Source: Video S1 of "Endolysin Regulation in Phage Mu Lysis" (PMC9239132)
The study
The authors examine which proteins bacteriophage Mu uses to break open its Escherichia coli host, and how its endolysin (the enzyme that attacks the peptidoglycan cell wall) is controlled. They use prophage mutants, cloned genes, culture density curves and microscopy.

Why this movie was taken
It shows individual cells carrying the parental (labelled wt) phage, alongside density curves of whole cultures. The cells are E. coli MC4100 lysogenic for Mu cts, whose temperature-sensitive repressor is inactivated by shifting from 30 to 42°C. T=50 means 50 min after induction. Images are greyscale transmitted light, apparently phase contrast (the methods list phase objectives), with no fluorescent marker. For videos, culture was placed directly on a coverslip and left open to air. The montage has six panels, three above three, each with one cell, its own clock from zero and its own 5 µm scale bar. The clocks appear to read minutes:seconds, and panels may end at different times. The frame interval is not given.

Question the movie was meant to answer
What happens to the shape and integrity of individual cells at this stage after induction, and how quickly?

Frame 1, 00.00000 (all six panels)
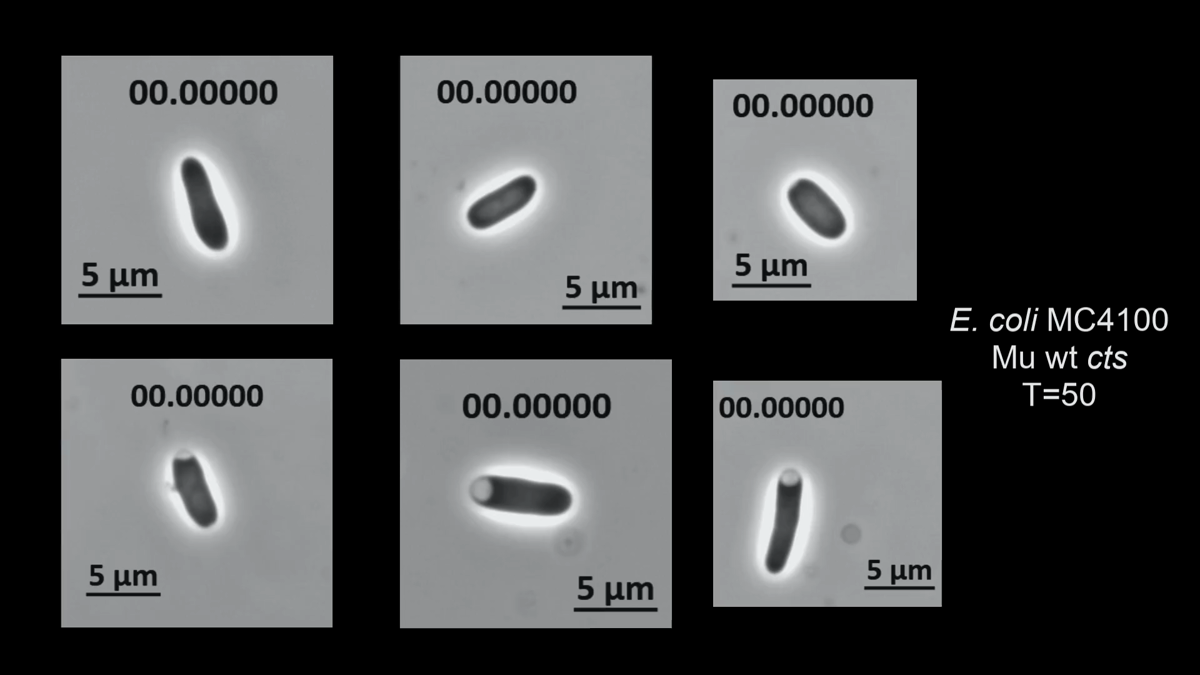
Each cell is an *E. coli* lysogen in which heating has inactivated the repressor, so the Mu prophage has been replicating by transposition and should now be making virions and lysis proteins. To let the virions out, Mu must defeat three layers: the cytoplasmic membrane, the peptidoglycan that bears turgor and holds the rod shape, and the outer membrane. From the published study, the endolysin gp22 is a SAR enzyme, made tethered to the cytoplasmic membrane and inactive until released into the periplasm. Its release depends on gp25, and the spanins gp23 and gp23.1 deal with the outer membrane. The movie probes how single cells give way.

At 50 min, all six cells are still rods with dense, phase-dark cytoplasm, so none has emptied and the wall still holds shape. The three upper cells look intact. The three lower cells each have a pale, rounded zone at one pole, clearest in the lower middle cell, where it is about 1.4 µm across and the dark cytoplasm ends at a concave edge. Its low density suggests fluid rather than cytoplasm, probably periplasm swollen where the inner membrane has pulled back. A polar envelope bulge, or plasmolysis as the open sample dries, could look similar.

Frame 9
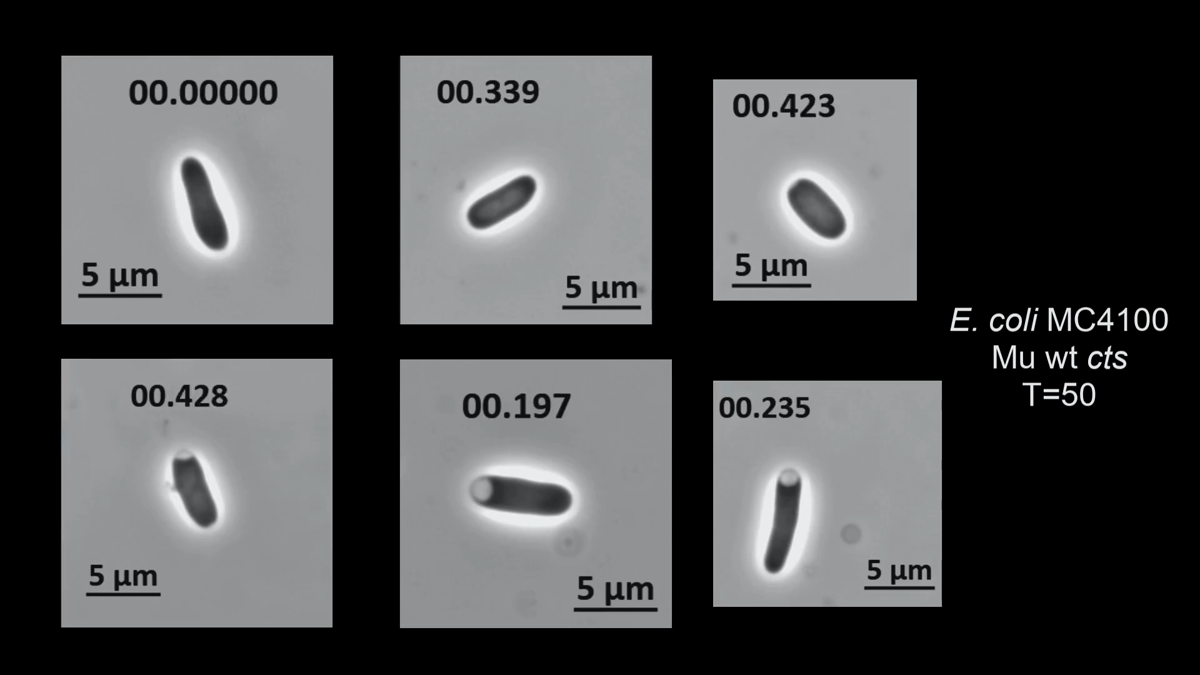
No cell visibly changes shape or loses density, so none lyses in this interval. The five panels whose clocks advance cover only about 0.2 to 0.43 on their counters, most likely fractions of a second. The upper left clock still reads zero, so that cell tells us nothing new.

In the three lower cells, the pale polar zones keep their size and the cytoplasm keeps its sharp boundary against them. These compartments are therefore stable on this timescale, not caught in the middle of a burst. The inner membrane still probably separates dense cytoplasm from the pale polar fluid, since an open breach would be expected to let the contents mix or escape quickly. The upper middle and upper right cells also remain dense rods, so their walls still resist turgor. Endolysin could already be cutting peptidoglycan at some sites, but any damage has not yet become a visible mechanical failure.

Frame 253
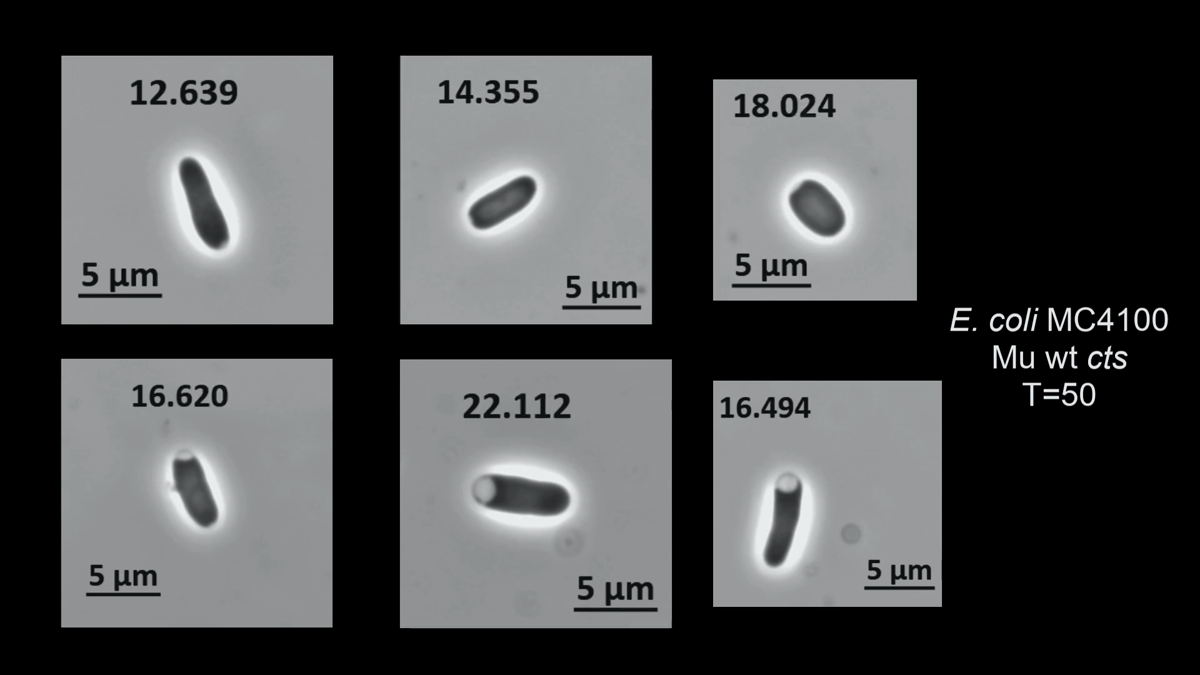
The cells have begun to shorten and widen, and the upper right one is visibly losing its rod shape: over about 18 s it goes from roughly 4.0 by 2.0 µm to 3.6 by 2.4 µm while its cytoplasm stays phase-dark. Its wall therefore seems to yield before the cell empties. Released gp22 probably cuts peptidoglycan all round, letting turgor push the rod toward a sphere. In other phages, SAR or secreted endolysin likewise makes rods contract before they burst [PMC12642591, PMC10865782]. Tilting or drying would not readily explain the broadening.

The lower right cell's dense body shortens most, by about 0.65 µm over 16 s, and its polar compartment grows slightly. The lower middle one shortens by nearly 0.5 µm over 22 s. Both keep a sharp cytoplasmic boundary, so the inner membrane probably still holds.

The other three change much less, but each of the upper two gains a first sign of a polar gap: a tiny pale notch in the upper left cell and a shallow dent in the upper middle one. None has burst.

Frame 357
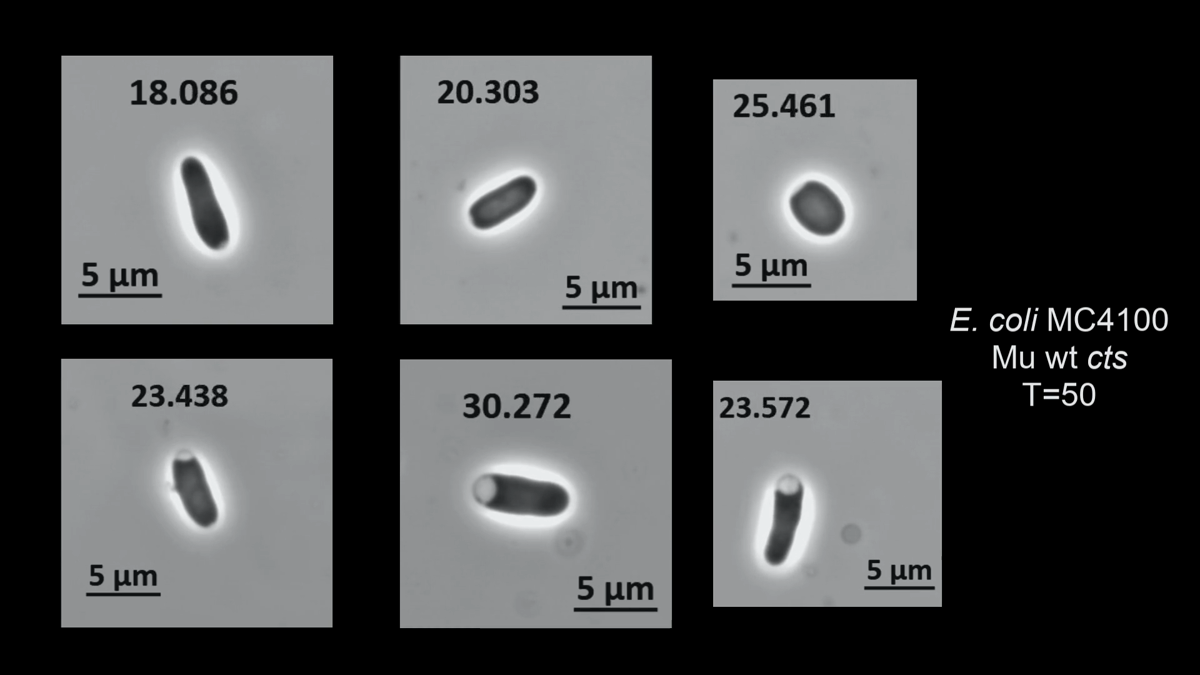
The upper right cell keeps rounding over about 7 s, to a blunt, slightly angular body only about 1.3 times as long as wide. Its wall is still yielding, and gradually rather than by sudden rupture. It remains phase-dark, so its membranes still hold the cytoplasm although the rod shape is largely gone. This fits gp22 cutting peptidoglycan while the outer membrane is still in place. In phage lambda, cells without working spanins stop as spheres bounded by that last membrane [PMC5295617].

The lower right cell goes on contracting, its dense body losing a further 0.3 µm with its polar compartment intact, so its wall is probably weakening too. The lower middle and lower left cells barely change.

The upper left cell remains a long, dense rod, but the pale spot at its wider pole becomes clearer. It may be starting a polar compartment like those in the lower cells. The cell also swings back and forth, which could expose a gap that was already there. The upper middle cell stays a rod with a shallow dent at one pole. No cell has lysed.

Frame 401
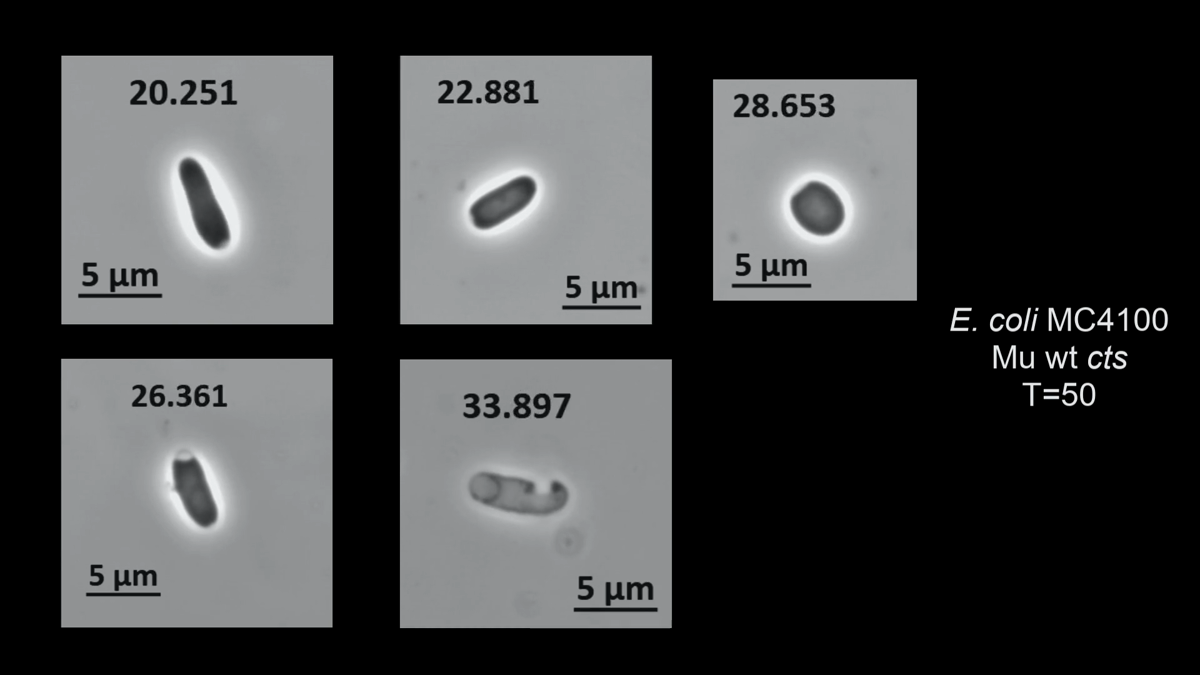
Two cells lyse, each in about a second, after shortening slowly for more than 20 s. The lower middle cell loses most of its density within 0.8 s, so its inner membrane and envelope must both have opened. A notch appears in its flank near the far pole while the cytoplasm is still half dark, with a faint plume outside it, so this is the breach. The ghost stays rod-shaped for nearly 3 s, so its peptidoglycan is probably cut locally, with enough wall left to hold the outline.

The lower right cell tears open along its side, next to the polar compartment, then collapses into a ragged crescent within about 1 s. Its envelope was probably weakened more widely, as its earlier contraction suggests, with spanins helping to disrupt the outer membrane, though the movie cannot show them. Its recording ends there.

In both remnants the pale polar compartment outlasts the cytoplasm as a rounded body, although in the lower right cell it is briefly lost from view during the tear. It is therefore probably membrane-bounded, and neither burst begins at its tip.

The upper right cell stays rounded and dense, showing that losing rod shape need not mean immediate lysis. The other three remain dense.

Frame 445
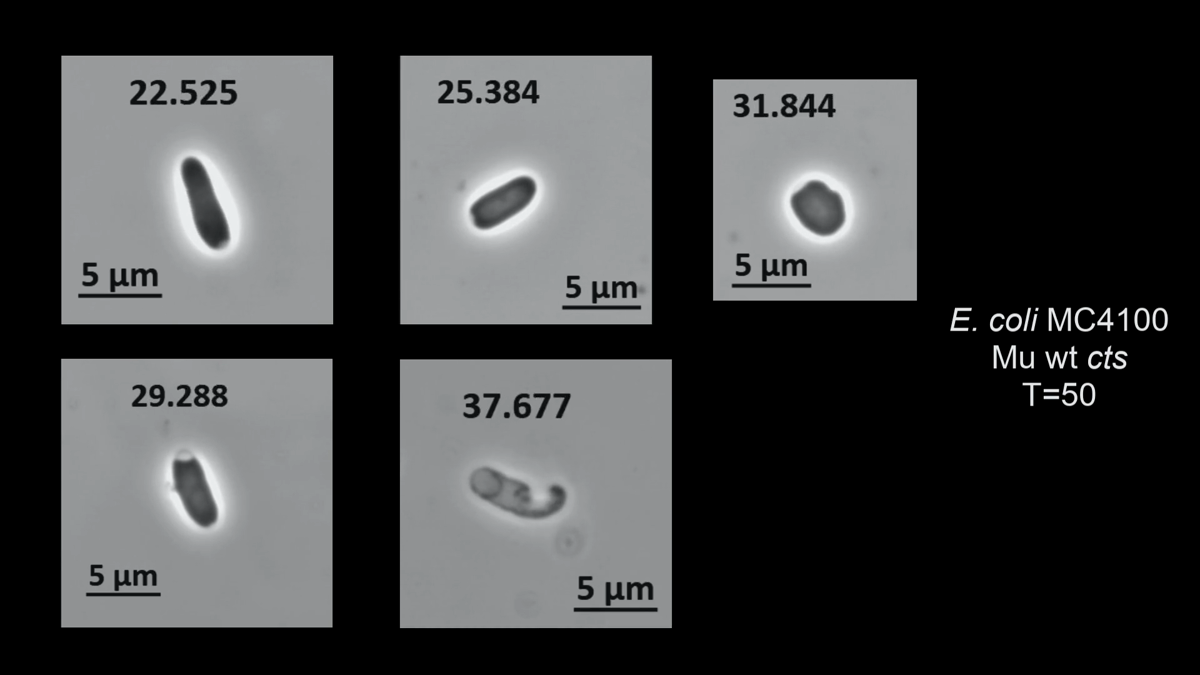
The lower middle ghost keeps coming apart after emptying. Over 3.8 s the notch in its flank widens into a broad gap and the far end curls into a hook, so the opening spreads gradually, unlike the sub-second loss of cytoplasm. With turgor gone, the probable causes are continued gp22 cutting and recoil or folding of already weakened envelope. The wall that held the rod outline just after lysis is therefore only a partial scaffold. The polar compartment stays round, which further suggests that it has its own closed membrane.

The upper right cell turns from smoothly rounded to lumpy, with a small protrusion and shallow dents appearing within about 1.1 s and persisting in changing form. It stays phase-dark, so it has not lysed. Its envelope is probably yielding unevenly where little peptidoglycan remains, though rolling could expose different contours.

The upper left, upper middle and lower left cells remain dense and unchanged, the last still with its polar cap.

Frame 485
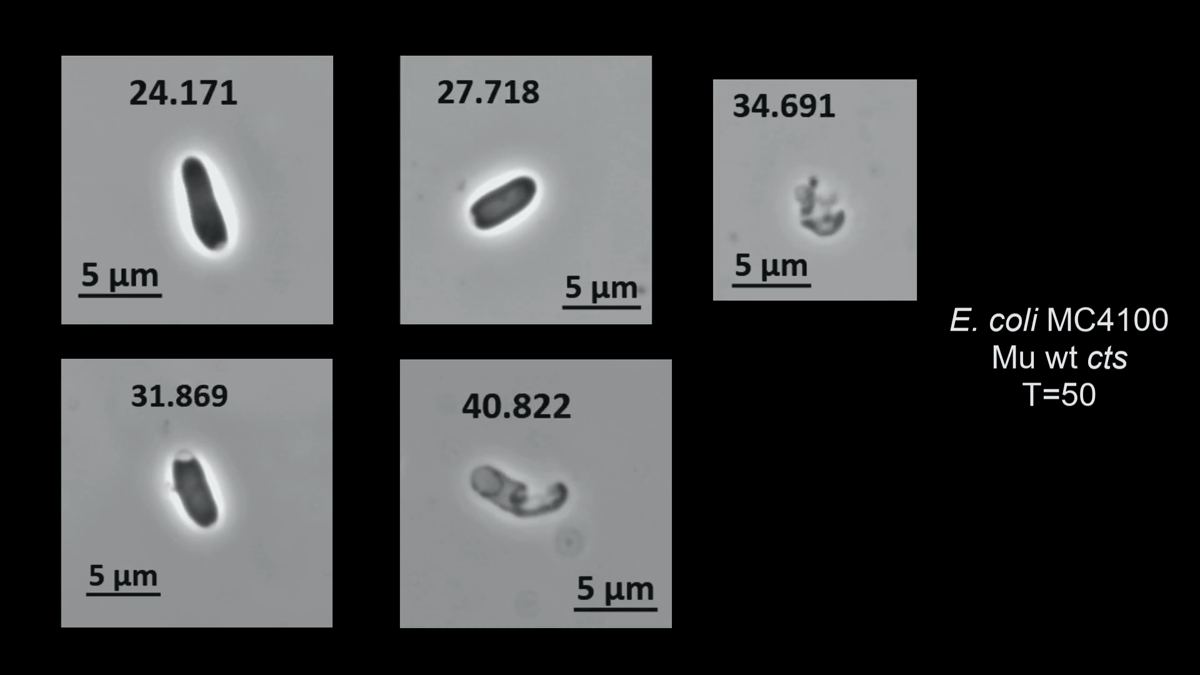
The upper right cell lyses: within about 0.3 s it goes from a dense, lumpy body to a pale, open shell, so its inner membrane and outer envelope have both given way. The breach opens on the side where the dents and protrusion had formed, which supports the idea that the envelope was weakest there. The cell had been nearly round for several seconds, so losing most of its shape-holding wall did not by itself empty it. The final step probably came when the outer membrane failed, as the published spanin model predicts, though rupture of a bare, pressurised membrane could look the same.

Over the next 2.5 s the shell folds and breaks into ragged pieces, whereas the lower middle ghost, which lysed as a rod, stays joined and only narrows and bends further at its gap. Wall digestion was therefore probably more extensive in the rounded cell.

The other three cells remain dense rods.

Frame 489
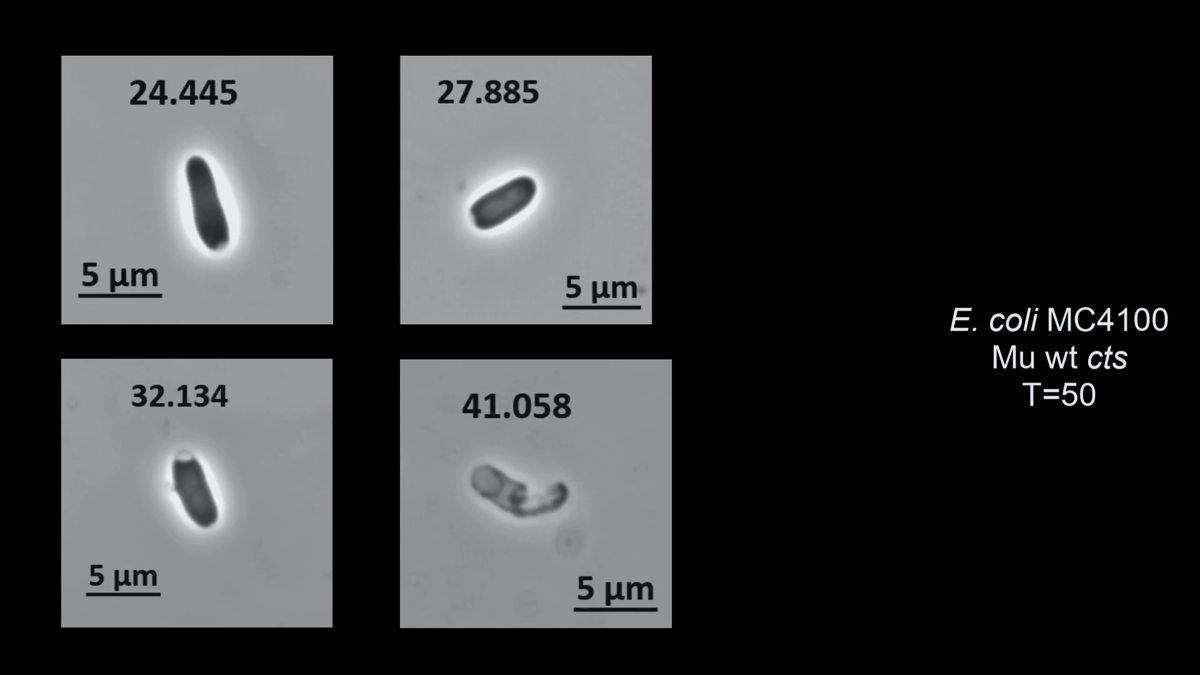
None of the four cells still being followed visibly changes over this 0.2 to 0.3 s. The upper right cell did not dissolve: its recording simply ends, so the movie cannot show how far its envelope fragments would go on breaking down.

The upper left, upper middle and lower left cells keep their dense cytoplasm and rod shape, so their inner membranes still hold and enough peptidoglycan remains to resist turgor. The lower left cell also keeps its pale polar cap, now for about 32 s, which shows that such a compartment can persist without immediate lysis. It may mark an envelope already altered by infection or drying, but it does not set the moment of bursting.

The lower middle ghost keeps its bent outline and rounded polar body. With its turgor already spent, any further wall cutting or folding is too slow to see over a fraction of a second, unlike the initial loss of cytoplasm.

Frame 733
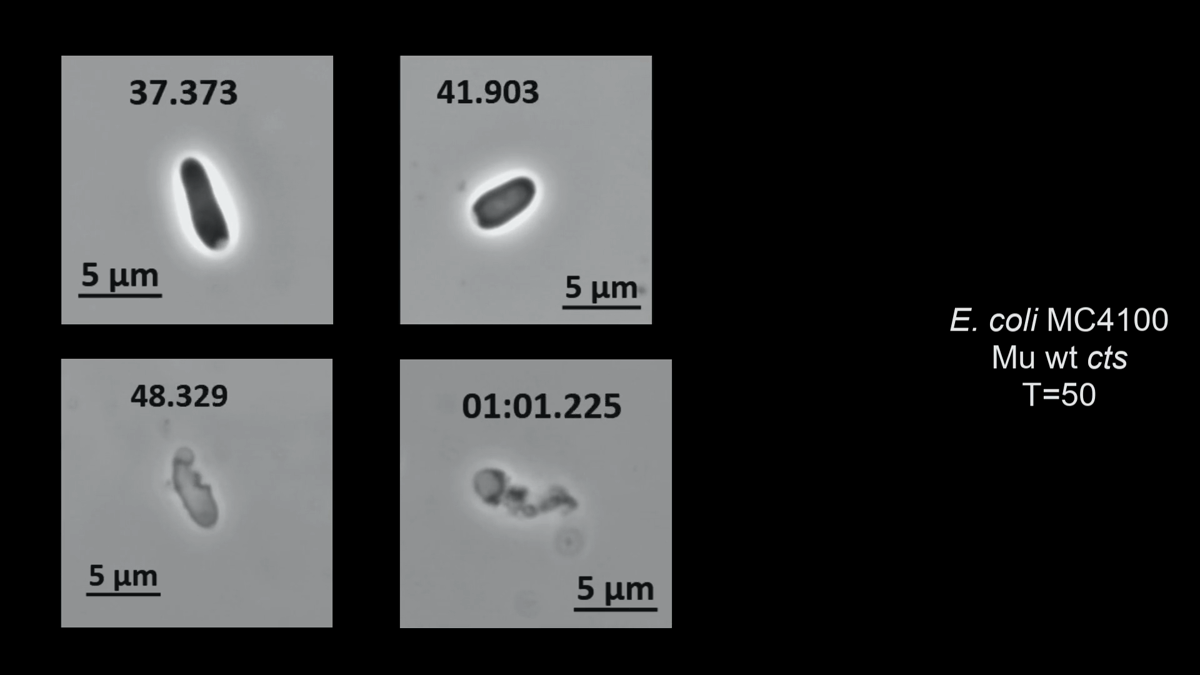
The lower left cell lyses: from about 37.8 s it loses most of its density in roughly a second, so its inner membrane and outer envelope have both opened. It had shortened by only about 3% and empties while still a rod, so enough peptidoglycan probably remains to hold the outline. A gap opens in its flank just below the polar cap, which marks the breach, and becomes more jagged over the next 10 s. The cap survives and rounds up. The lower right cell also opened beside its compartment, but the lower middle cell opened near its far pole, so a weak point there is only a possibility.

The lower middle ghost breaks down over about 20 s from a bent shell into a lumpy chain, probably through continued gp22 cutting and membrane collapse, while its polar body stays round.

The upper middle cell stays dense but is losing its rod shape: over 14 s it shortens from about 4.4 to 4.15 µm, widens by about 0.2 µm, and the dent at one pole becomes a pale bay. The widening points to a yielding wall rather than drying. The upper left cell's pale spot grows into a distinct notch and persists as the cell swings, which favours a real compartment.

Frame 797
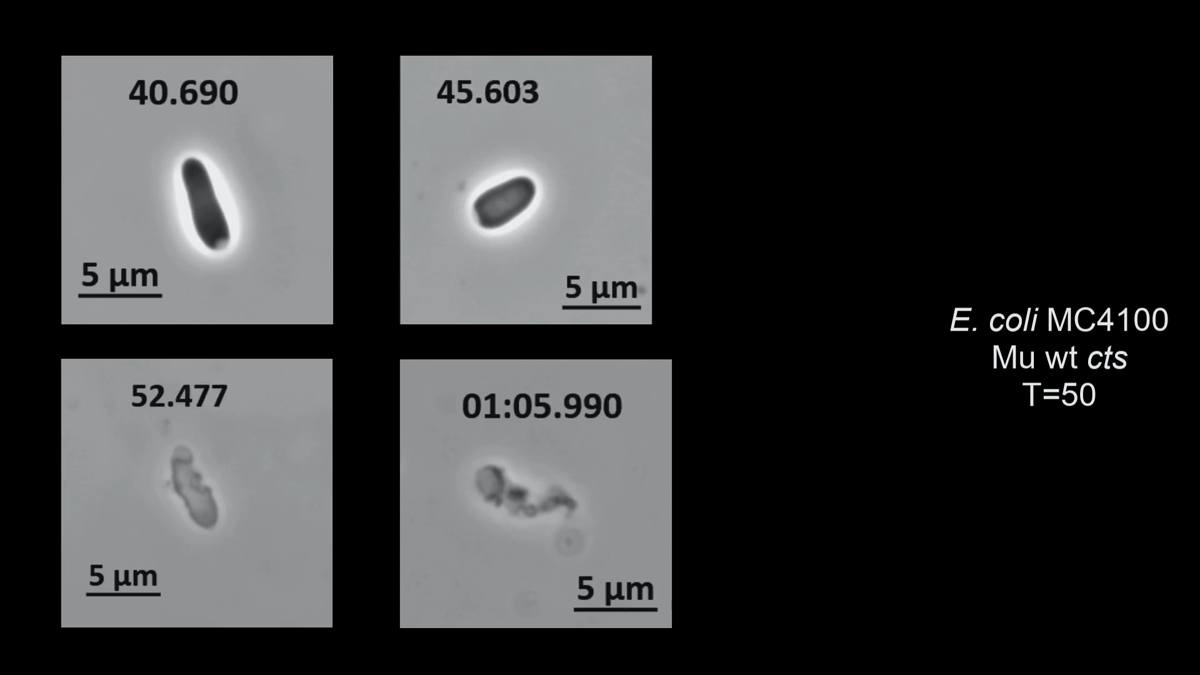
No further cell lyses over these 3 to 5 s, but the upper middle cell goes on yielding: it shortens by about 0.1 µm and widens by a similar small amount, with the pale bay at one pole still open. Its cytoplasm stays phase-dark, so its inner membrane still holds while the wall gives way slowly. The upper left cell keeps its dense cytoplasm and rod outline. Its polar notch persists with little net growth, so its inner membrane has probably pulled back locally and then nearly stabilised, as in the capped cells before they burst.

The torn flank of the lower left ghost curls inward into a rounded lobe, and the indentation reaches farther down the cell, while the emptied rod keeps its length and its cap. Loose envelope edges are probably folding now that turgor is gone, and the remaining peptidoglycan still acts as a scaffold. The lower middle remnant stays a lumpy chain, and the envelope around its polar body looks slightly less regular, a hint that this region may be slackening too.

